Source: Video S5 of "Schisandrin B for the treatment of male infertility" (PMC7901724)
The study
The authors work with a Balb/c mouse model of oligoasthenospermia (low sperm number and poor sperm motility). They test schisandrin B, a compound from the herbal prescription Wuzi Yanzong-Pill, given by mouth, and examine testis tissue, sperm, breeding and testicular gene expression.

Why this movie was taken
It is one of five live recordings of sperm samples from the mouse cauda epididymidis, viewed under an automatic semen analysis system (Suiplus). The five groups are normal mice, untreated model mice, and model mice given testosterone propionate, Wuzi Yanzong-Pill or schisandrin B (20 mg/kg/day by gavage for 2 weeks). The file has no descriptive caption or label; from the order of the groups this fifth video is probably the schisandrin B group, but that is not certain. It is a single panel with sperm bright on a dark background; no fluorescent marker is mentioned, and the meaning of any colour is not stated. Frame interval, real duration and scale are not given.

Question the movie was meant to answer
How many sperm are in the field in this sample, and whether and how do they move?

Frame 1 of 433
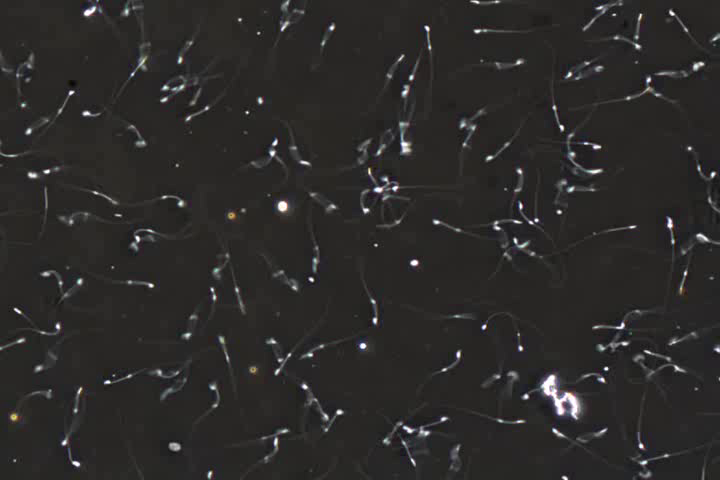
Mature mouse sperm from the cauda epididymidis fill this field, roughly a hundred of them, lit by the light they scatter rather than by a label. Each cell has a compact, strongly scattering head carrying the condensed paternal DNA, a thicker midpiece wrapped in mitochondria, and a long principal piece that fades into the background. Many tails carry a second bright spot some way behind the head, perhaps a retained cytoplasmic droplet at the end of the midpiece or a sharp bend there.

From other work, cauda sperm stay quiescent until dilution into medium, when bicarbonate and calcium raise cAMP and axonemal dyneins, fed by ATP from glycolysis and mitochondria, bend the flagellum. The model impairs sperm number and motility; the movie asks how far both hold up in this sample, probably from schisandrin B-treated mice.

Sperm are plentiful here and most look intact, with heads pointing in all directions, so no shared flow or alignment is evident. Some flagella are straight, others arched or hooked, and a few cells cross or cluster at their heads. Smeared, doubled midpieces suggest that many were beating as the image formed, but one frame cannot separate progressive swimming from beating on the spot. The rounder bright bodies may be other cells or debris.

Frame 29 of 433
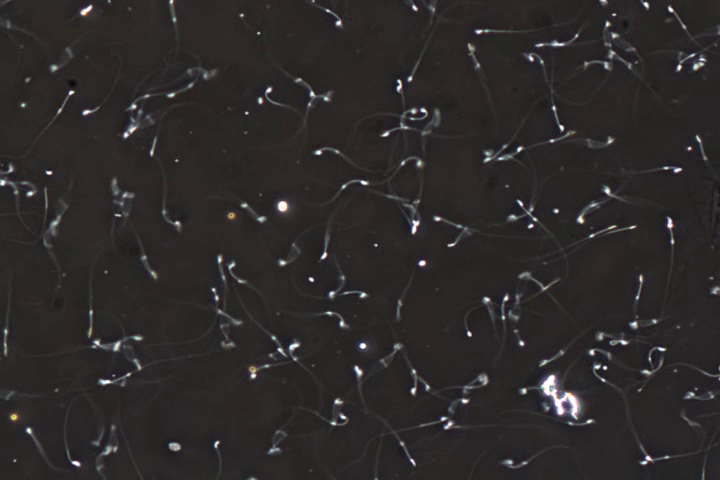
Most sperm in this sample are swimming under their own power: over these 28 frames their heads have left their starting places in many directions, while round bodies and the bright clump stay nearly fixed, so bulk flow cannot explain the spread. In the middle of the field two sperm travel as one unit. Their heads stay together while two midpieces open into a loop and close again within a few frames, and the unit advances heads-first by about four midpiece lengths, counting from head to bright spot. Both flagella probably thrust the same way. Elsewhere midpieces fan into blurred wedges at changing bends, confirming rapid beating, which probably reflects dynein sliding doublets on alternate sides of the axoneme, supplied with ATP.

A minority do not progress. Several straight cells keep the same head position throughout and may be immotile or dead, or stuck to the glass; an arched cell near the bright clump shifts only slightly. The spot behind the head persists in these straight, still cells, which favours a droplet or other fixed structure there over a bend.

Sperm remain plentiful as swimmers cross the field. Without time and scale, speed cannot be graded.

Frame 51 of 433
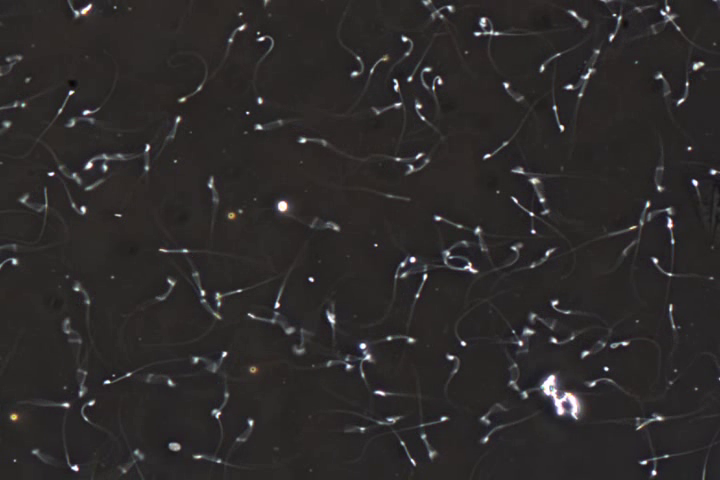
Progressive swimming persists, and individual cells can now be followed. Near the middle of the field, the joined pair and a single sperm advance head-first on nearly opposing courses, the pair by about three midpiece lengths over these 22 frames, without an obvious pause. The single cell's midpiece switches between straight and bent as it goes. Alternating bends that largely balance out would keep a path this direct, so dynein activity is probably well coordinated along its axoneme. The loop behind the pair's heads stays open through most of the later frames and closes only briefly. Its two edges are sharp, and each midpiece keeps its own line, so it is two midpieces held apart rather than one cell's deep bend, and it is not evidence for hyperactivation.

The arched cell near the bright clump keeps its head almost in place, so any beat it has is too feeble to move it, or it is tethered. Several straight sperm still hold their positions even as swimmers cross them, consistent with being dead, immotile or stuck. Motility therefore differs from cell to cell, and sperm remain about as plentiful.

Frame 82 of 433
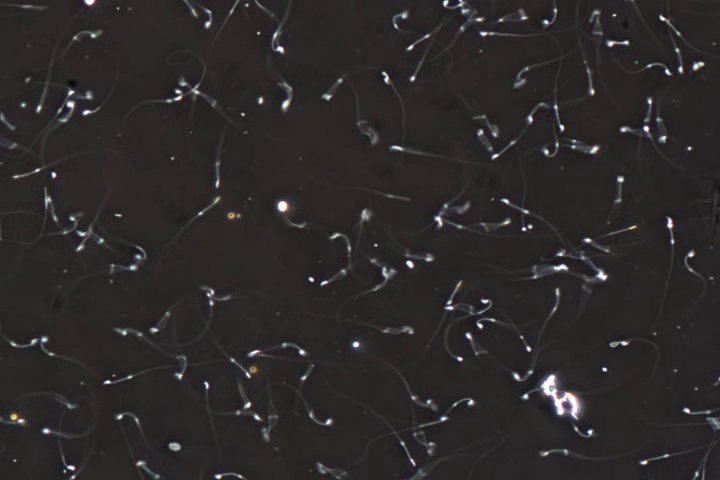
Two sperm keep swimming as a joined pair. Their heads stay together and their midpieces form a spindle that opens, narrows and reopens every few frames, while the unit advances heads-first by roughly four midpiece lengths without an obvious stop. Each midpiece keeps its own bright spot at its far end, so there are two flagella here rather than one blurred at its beat extremes. They probably push in nearly the same direction, with the heads stuck together or simply held close. Free-swimming mouse sperm attached to each other at the head in duos or trios have been recorded in other work (PMC4354980).

Around the pair, swimmers have rearranged while the large round bodies hardly move, so flow still cannot explain the motion. Several straight sperm hold their places. One arched cell near the clump creeps about half a midpiece, which suggests weak, unbalanced beating, tethering or passive drift. Sperm remain similarly plentiful, with motile cells still the majority.

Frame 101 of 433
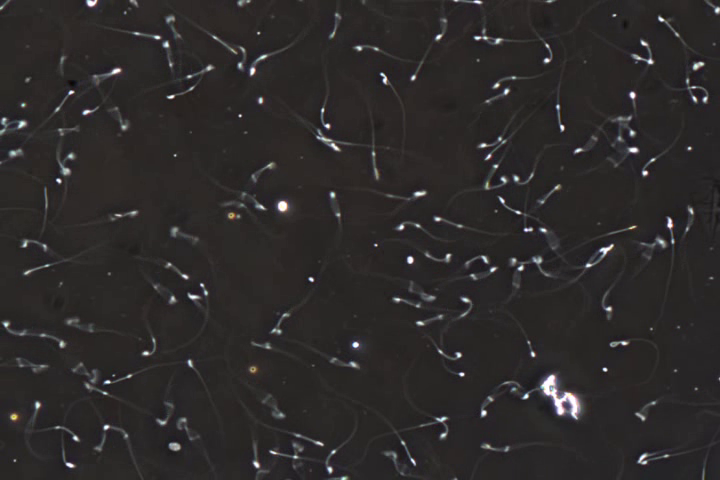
The joined pair keeps swimming as one unit, advancing heads-first by about two midpiece lengths along a gently curving course, a little slower per frame than before. Its spindle widens and narrows but keeps two distinct edges meeting at the heads, and stays open through several frames in a row, whereas neighbouring single cells mostly blur into wedges. Two separately beating flagella explain this better than one. The slow turn suggests their combined thrust is slightly unequal, or that nearby cells nudge them.

The pair also leaves a crowd that had gathered around it as those cells separate, so most contacts here are probably crossings rather than agglutination. Another knot of beating cells forms nearby and has not yet cleared.

Several straight sperm keep their head positions while neighbours pass. Close to the clump, a sperm hooked into a small loop just behind its tip holds both place and shape, favouring immotility or attachment, while the arched sperm beside the clump creeps on by less than half a midpiece. Sperm remain plentiful and mostly motile.

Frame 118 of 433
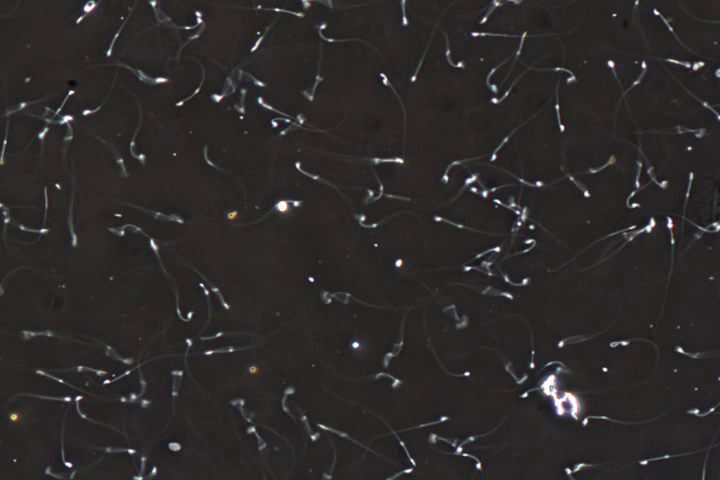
The joined pair keeps its heads together and moves on by about two and a half midpiece lengths in 17 frames, slightly faster than just before. Its spindle opens, then closes to a narrow shaft, so the two flagella are probably swinging together and apart while thrusting the same way. The pair draws level with and passes the head of a straight sperm that neither yields nor follows. That fits a dead or immotile cell stuck to the glass, or one lying in another plane.

The knot noted earlier loosens as its cells fan out, which supports chance crossings over agglutination. A new crowd gathers around the head of another stationary sperm and has not cleared.

A swimmer also passes the large round body without moving it, whereas a smaller one stays put and then shifts slightly, probably nudged by a passing flagellum rather than flow. The small-looped cell near the clump remains unchanged, while the arched sperm beside the clump shifts by about half a midpiece. Motile sperm still predominate.

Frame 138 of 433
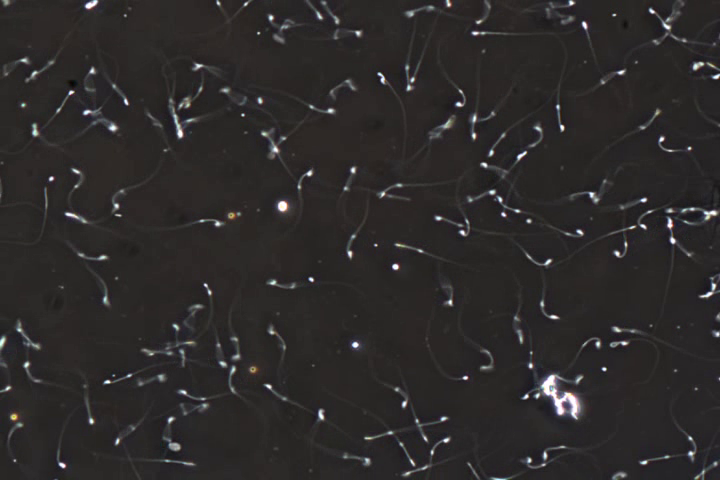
The joined pair pushes heads-first past a second stationary straight sperm and covers roughly two midpiece lengths in 20 frames, much as before. Its heads overlap the still cell's head midway, then clear it with their spindle intact. Neither cell captures or displaces the other, which argues against generally sticky heads and fits different focal depths or firm attachment of the still cell to the glass.

The crowd behind the pair thins as its members swim off in several directions, further evidence that these gatherings are mostly chance crossings. Fresh crossings form elsewhere.

Above the pair, another sperm advances more slowly while its midpiece goes from a blurred bend to a sharp hook. Such a deep bend suggests temporarily one-sided dynein activity, but this short stretch cannot establish hyperactivation, and an existing bend rotating into view could look similar.

Several straight sperm and the hooked cell above the clump hold their places. Motile cells still predominate.

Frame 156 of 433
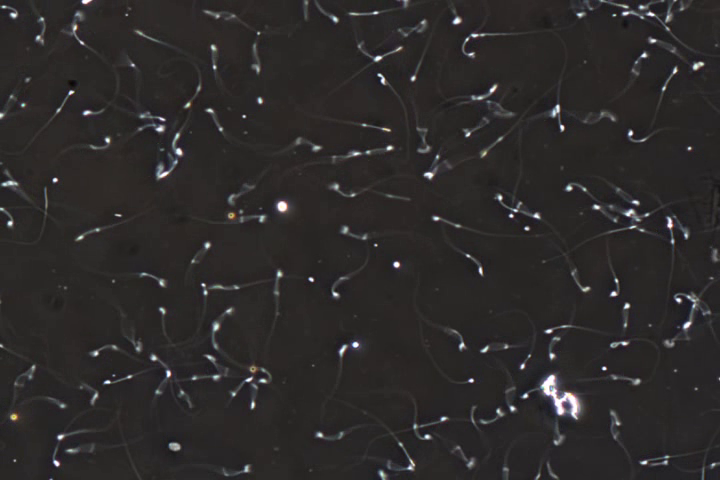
The sperm noted earlier for its sharp hook is probably showing a recurring phase of its beat. Its midpiece straightens and then hooks again toward the same side, while the cell advances head-first by about one midpiece length. Dynein sliding is therefore probably stronger on one side of the axoneme, although brief opposite bends could be missed. Because it still makes headway, hyperactivation remains unproven. Below it, two other swimmers alternate between straight, hooked and fanned midpieces. Their heads swing slightly from side to side as they gain one to one and a half midpiece lengths.

The joined pair swims out of the field, so its persistence can no longer be tested. A tangle of several cells has moved in more slowly from the same edge, twisting without separating. It could be true agglutination or an unresolved crossing.

Nearby straight sperm and the small-looped cell above the clump hold their places, while motile cells still predominate.

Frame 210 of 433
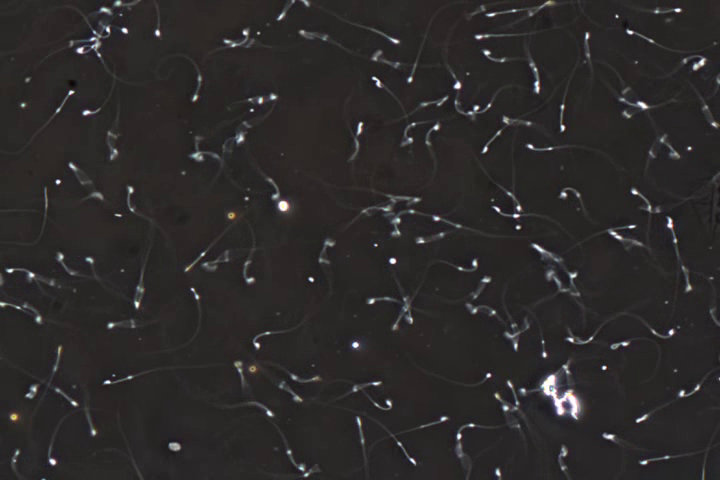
The tangle that entered from the edge resolves into fewer cells as it moves. One leading sperm pulls away, and two others swim on side by side. Their heads are first about a head's width apart and then together, while their midpieces open and close a loop much like the earlier pair's. These two reach the small-looped sperm and pass over it. There they meet other swimmers, and a cluster of several heads continues toward the bright clump, coming apart as it arrives. Loose, reversible attachment at the heads explains this better than crossing alone, although single cells cannot be followed through the densest moments. Mouse sperm do form such transient attachments in other work (PMC4354980). Elsewhere crowds disperse and new ones form, as expected for dense, independent swimmers.

The looped sperm keeps its place and its loop throughout, so it is probably immotile and fixed to the glass, bent by a structural fault or by handling rather than by beating.

Beside the clump, the arched sperm and a second slow one creep in roughly the same direction by about one midpiece, one of them mostly while the cluster passes. That favours passive drift in fluid stirred by swimmers over weak beating. Several straight sperm remain fixed, and vigorous swimmers still predominate at a similar density.

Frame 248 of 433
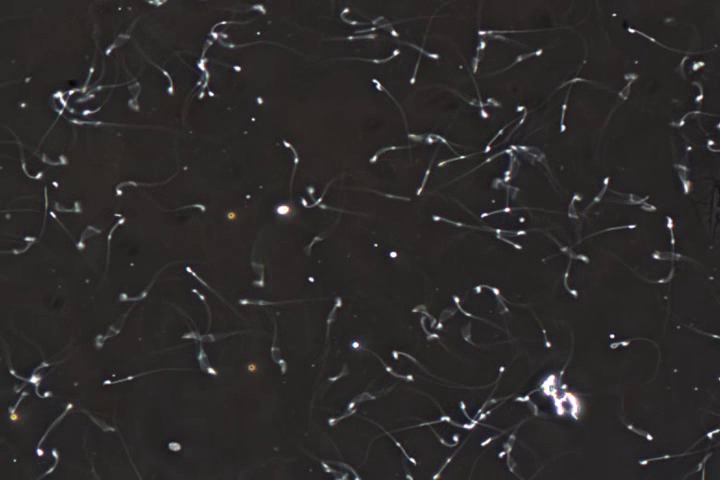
The sperm that reach the bright clump do not appear to become trapped there. They gather beside it, fan apart, and different-looking groups form again, so the loose group noted earlier no longer has a recognisable identity. Near the far edge of the field, by contrast, two sperm now have their heads pressed together while their midpieces splay widely apart, and the unit moves only slowly. Flagella pointing in different directions would largely cancel each other's thrust. A denser knot of beating cells also surrounds a long-stationary straight sperm elsewhere. It has not cleared, so adhesion remains possible there.

The two slow sperm near the clump each creep by roughly half a midpiece, in different directions. A large body near mid-field changes outline from round to oval just as a swimmer's head touches it, and stays oval, so it was probably tipped by that contact. These unequal displacements fit local stirring by flagella better than bulk flow.

The looped sperm and several straight ones stay fixed, while vigorous swimmers still predominate at a similar density.

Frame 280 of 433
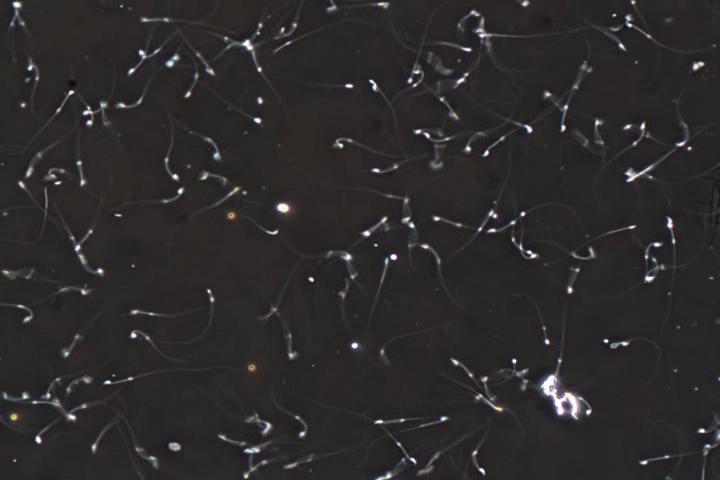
The crowd around a long-stationary straight sperm, probably the one noted earlier, disperses without capturing its neighbours, so adhesion now looks unlikely there. Beating cells crowd the still cell's head, then thin out, and one of the departing cells is still creeping away. Both cells fit an immotile sperm attached to the glass and crossed by independent swimmers. The two sperm joined at their heads near the far edge behave differently: through most of the interval their heads stay together with the midpieces splayed, and the unit drifts on by about two midpiece lengths until other cells crowd over it. Lasting contact is therefore the exception here, but it does occur.

A sperm swims head-first into the bright clump. Late on, its tail trails from the near side while a bright spot appears on the far side. This is probably its head emerging after passing over or under the clump, but another cell or temporary entrapment remains possible.

Of the two slow sperm beside the clump, one now barely shifts while the other gains a little over half a midpiece, which fits uneven local stirring. The looped sperm stays fixed, and vigorous swimmers still predominate at similar density.

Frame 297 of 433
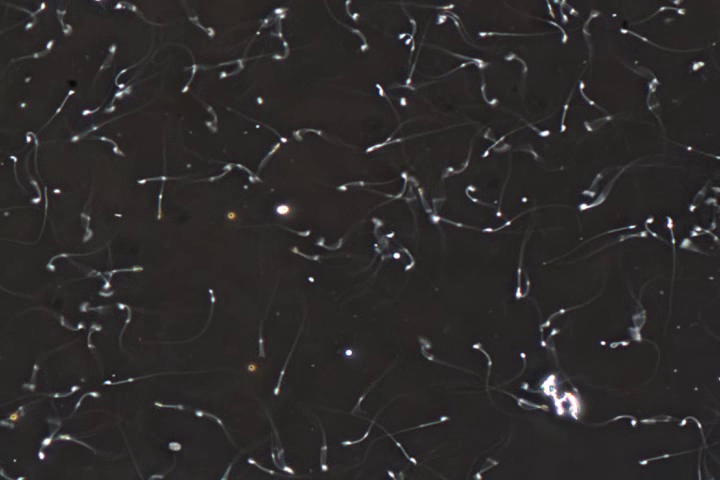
A sperm very probably swims clear of the bright clump: a head moves away on the far side, drawing a tail out behind it until about a midpiece length separates them. That favours passage over or under the clump rather than entrapment.

In another part of the field, two sperm advance side by side, the leading one by more than two midpiece lengths. Two heads and two midpieces are distinct, and the heads separate slightly and close again, so these are two cells sharing a course, loosely attached or held close by fluid forces. One has a thick, evenly bright midpiece with no obvious spot at its end, unlike most of its neighbours.

Nearby, a single sperm gains about one midpiece while its hooked bend straightens, narrows and then blurs into a two-edged spindle. A spindle alone therefore cannot identify a joined pair. This cell lacks the second midpiece with its own bright spot that marked the earlier pair.

One straight sperm creeps head-first by less than half a midpiece without an obvious bend, either beating feebly or drifting. Its straight neighbours and the looped sperm stay nearly fixed, while swimmers still predominate at similar density.

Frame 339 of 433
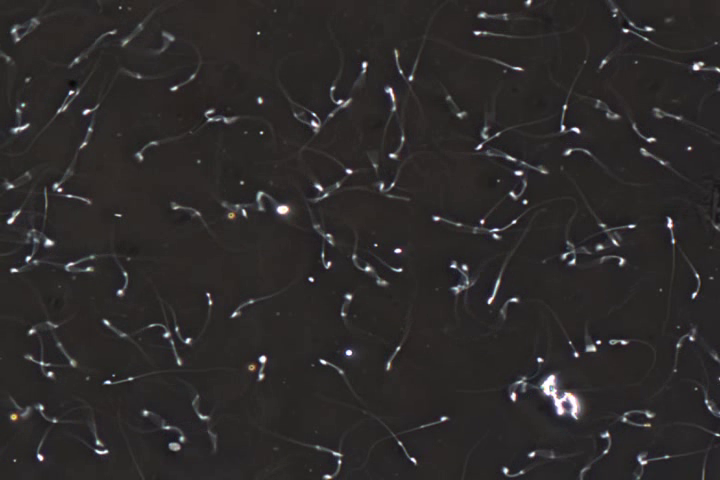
Progressive swimming continues, and the two sperm that had been sharing a course part company early on: one falls behind, showing that their closeness was not permanent. The other, with the thick, bright midpiece, advances head-first by about six midpiece lengths along a gently curving path. It shows one head and one tail, and its midpiece alternates between a single straight shaft, a smooth bend and a broad blur. That fits one flagellum sweeping between its beat extremes, although two tightly aligned cells cannot be excluded because the midpiece is unusually bright. Reversing dynein-driven bends, slightly unequal on the two sides of the axoneme, could give both the fanning and the shallow turn.

Near the clump, one of the slow sperm is carried mostly sideways by nearly two midpiece lengths while a tangle of swimmers surrounds it, then nearly stops once they clear. Its arched neighbour shifts less in a similar direction. Both movements fit passive dragging by beating flagella.

The looped sperm and several straight cells stay fixed as swimmers pass, consistent with attachment to the glass. Vigorous swimmers still predominate at a similar density.

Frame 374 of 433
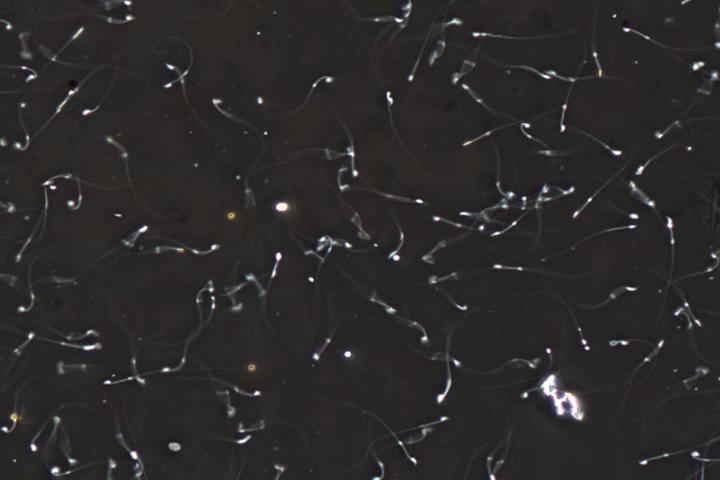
Sperm in this sample mostly keep swimming as independent cells even when they meet. Between the mid-field and the bright clump, the thick-midpieced swimmer advances head-first by about five midpiece lengths without an obvious stop. Its flagellum alternates between curved, straight and fanned, and its head wobbles slightly. Bends that roughly cancel over each beat cycle could keep its course this direct; in other work, mouse sperm also straighten an asymmetrical beat by rolling about their long axis (PMC4354980), which cannot be judged here. Midway, a second swimmer reaches the same spot and their heads nearly overlap. Within a few frames the two diverge, which favours crossing over adhesion.

Nearby, several swimmers gather over the tail of a fixed straight sperm, several with midpieces lying nearly parallel. This group has not cleared, so brief attachment remains possible there.

The looped sperm and several straight ones hold their places, while one straight cell near the clump creeps by about half a midpiece or a little more, probably passively. Vigorous swimmers still predominate at similar density, so motility shows no obvious decline over the movie so far.

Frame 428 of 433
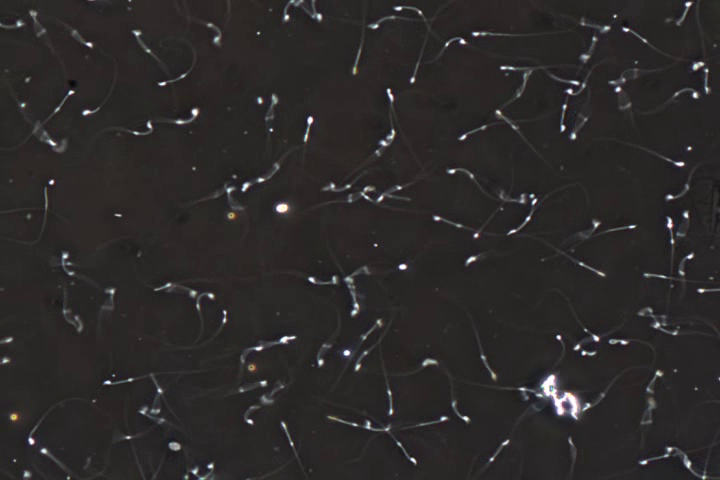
Progressive motility is sustained to nearly the end of the recording. One sperm advances past the large round body in mid-field, covering about five to six apparent midpiece lengths at a fairly steady pace. The body stays put. Its midpiece looks mostly straight and narrow, so alternating bends are probably balanced, or the beat is seen partly edge-on.

The crowd over the fixed straight sperm's tail has largely dispersed, leaving that cell in place. This resolves the earlier doubt in favour of crossing rather than lasting attachment. Near the clump, the arched sperm and a straight neighbour creep the same way by about half a midpiece, whereas a small round body in mid-field drifts the other way as swimmers brush it, supporting local stirring over bulk flow. The looped sperm stays fixed.

Sperm remain plentiful and mostly motile, with an immotile minority. Without the other groups, speed or dose effects, this cannot be credited to schisandrin B.

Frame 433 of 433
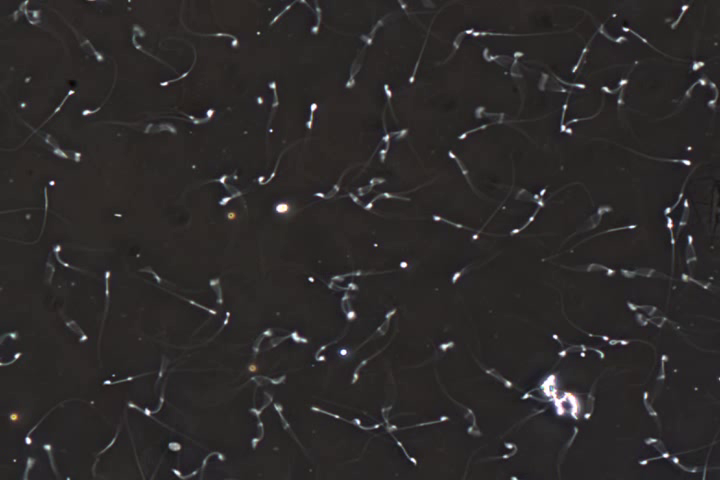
Sperm are still beating and progressing as the recording ends, and these last five steps show that not all beating yields headway. Two cells close to the small round body in mid-field slide past each other on nearly opposite courses. Each gains a little under half an apparent midpiece, as independent self-propulsion predicts and shared flow does not. Beside the same body, a third sperm's head swings to and fro with almost no net gain. Its midpiece bows repeatedly toward the same side, so its dynein is active but its thrust is one-sided, perhaps with brief tethering. Just beyond it, two sperm have their heads in contact and keep them together to the final frame while their midpieces splay and reapproach, so they may have joined, although five steps cannot exclude an overlap.

Midpiece shape changes so much between consecutive frames that beat frequency cannot be read reliably. The looped sperm and several straight ones remain fixed.

The sample thus ends as it began: dense, mostly motile, mainly progressive sperm alongside an immotile minority. Velocity and any treatment effect remain untested here.

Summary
Each mature sperm drives itself with its flagellum: axonemal dyneins, supplied with ATP by glycolysis and the midpiece mitochondria, slide microtubule doublets to make travelling bends. That mechanism is known from other work; the movie shows only its output. Roughly a hundred sperm fill the field at frame 1, and density stays similar to frame 433. Most are already swimming by frame 29, in all directions, while large round bodies stay nearly fixed, so flow cannot explain the movement. Individual cells advance several midpiece lengths (frames 297–339, 339–374, 374–428), their midpieces alternating between straight, hooked and fanned. One pair, joined at the heads, swims as a unit from the first frames until it leaves near frame 150, covering about one midpiece length (head to bright spot) every seven to eight frames, much like single cells. Other head-to-head contacts last for tens of frames (about 163–187 and 236–272), but most crowds form and disperse as chance crossings. A minority, around ten straight cells, keep the same head positions from frame 1 to 433, and a looped sperm stays fixed from the first frames. A few others creep, mostly when swimmers pass, so they are probably stirred. Motility shows no obvious decline.

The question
The movie answers this partly. It clearly shows plentiful sperm, about a hundred per field by rough estimate (frames 1, 101, 210, 297 and 433), most of them motile and mainly progressive. Stationary cells are clear when frames 1 and 433 are compared, and beating with little headway appears in 428–433. Crossings, blurred flagella and cells entering or leaving prevent an exact count or motile percentage. Without time and scale, concentration, velocity and beat frequency cannot be measured. Beside the paper's other recordings, this field resembles the first video in density and movement, whereas the second is much sparser and the fourth sparser with more fixed cells; the third is denser. Group identity is only inferred from file order, magnification may differ, and each is a single recording, so a benefit of schisandrin B is suggested at most, not shown.

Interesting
1. Many sperm carry a bright spot behind the head at a nearly constant distance, roughly a sixth of the way along the visible tail, where the midpiece should end. It persists in still, straight cells. It could be a cytoplasmic droplet, which most mouse cauda sperm normally still carry (PMC3796460), so it need not mean incomplete maturation; or it could be scattering from the midpiece end. Moderately sure it is structural, unsure what it is. Test with high-resolution phase contrast, electron microscopy and droplet counts across groups.

2. Two fixed flagella have a midpiece-like bright segment that ends bluntly without a head, throughout the movie. A round particle near one of them drifts independently from frame 1 on, so it is not attached. They could be tails broken off at a weak head–tail junction or by handling. Moderate confidence that they are headless, low for the cause. Test by focal series, DNA and tubulin staining, and counts of headless tails.

3. Heads of some swimmers stay together, and the outcome seems to depend on geometry: the pair with nearly parallel flagella travels as far as single cells, while one with splayed flagella barely progresses (236–272). In other work three joined mouse sperm progressed faster than single cells (PMC4354980); no such gain is evident here. Moderate confidence for the joining, low for the geometry. Test with membrane labels, longer tracking and counts across groups.

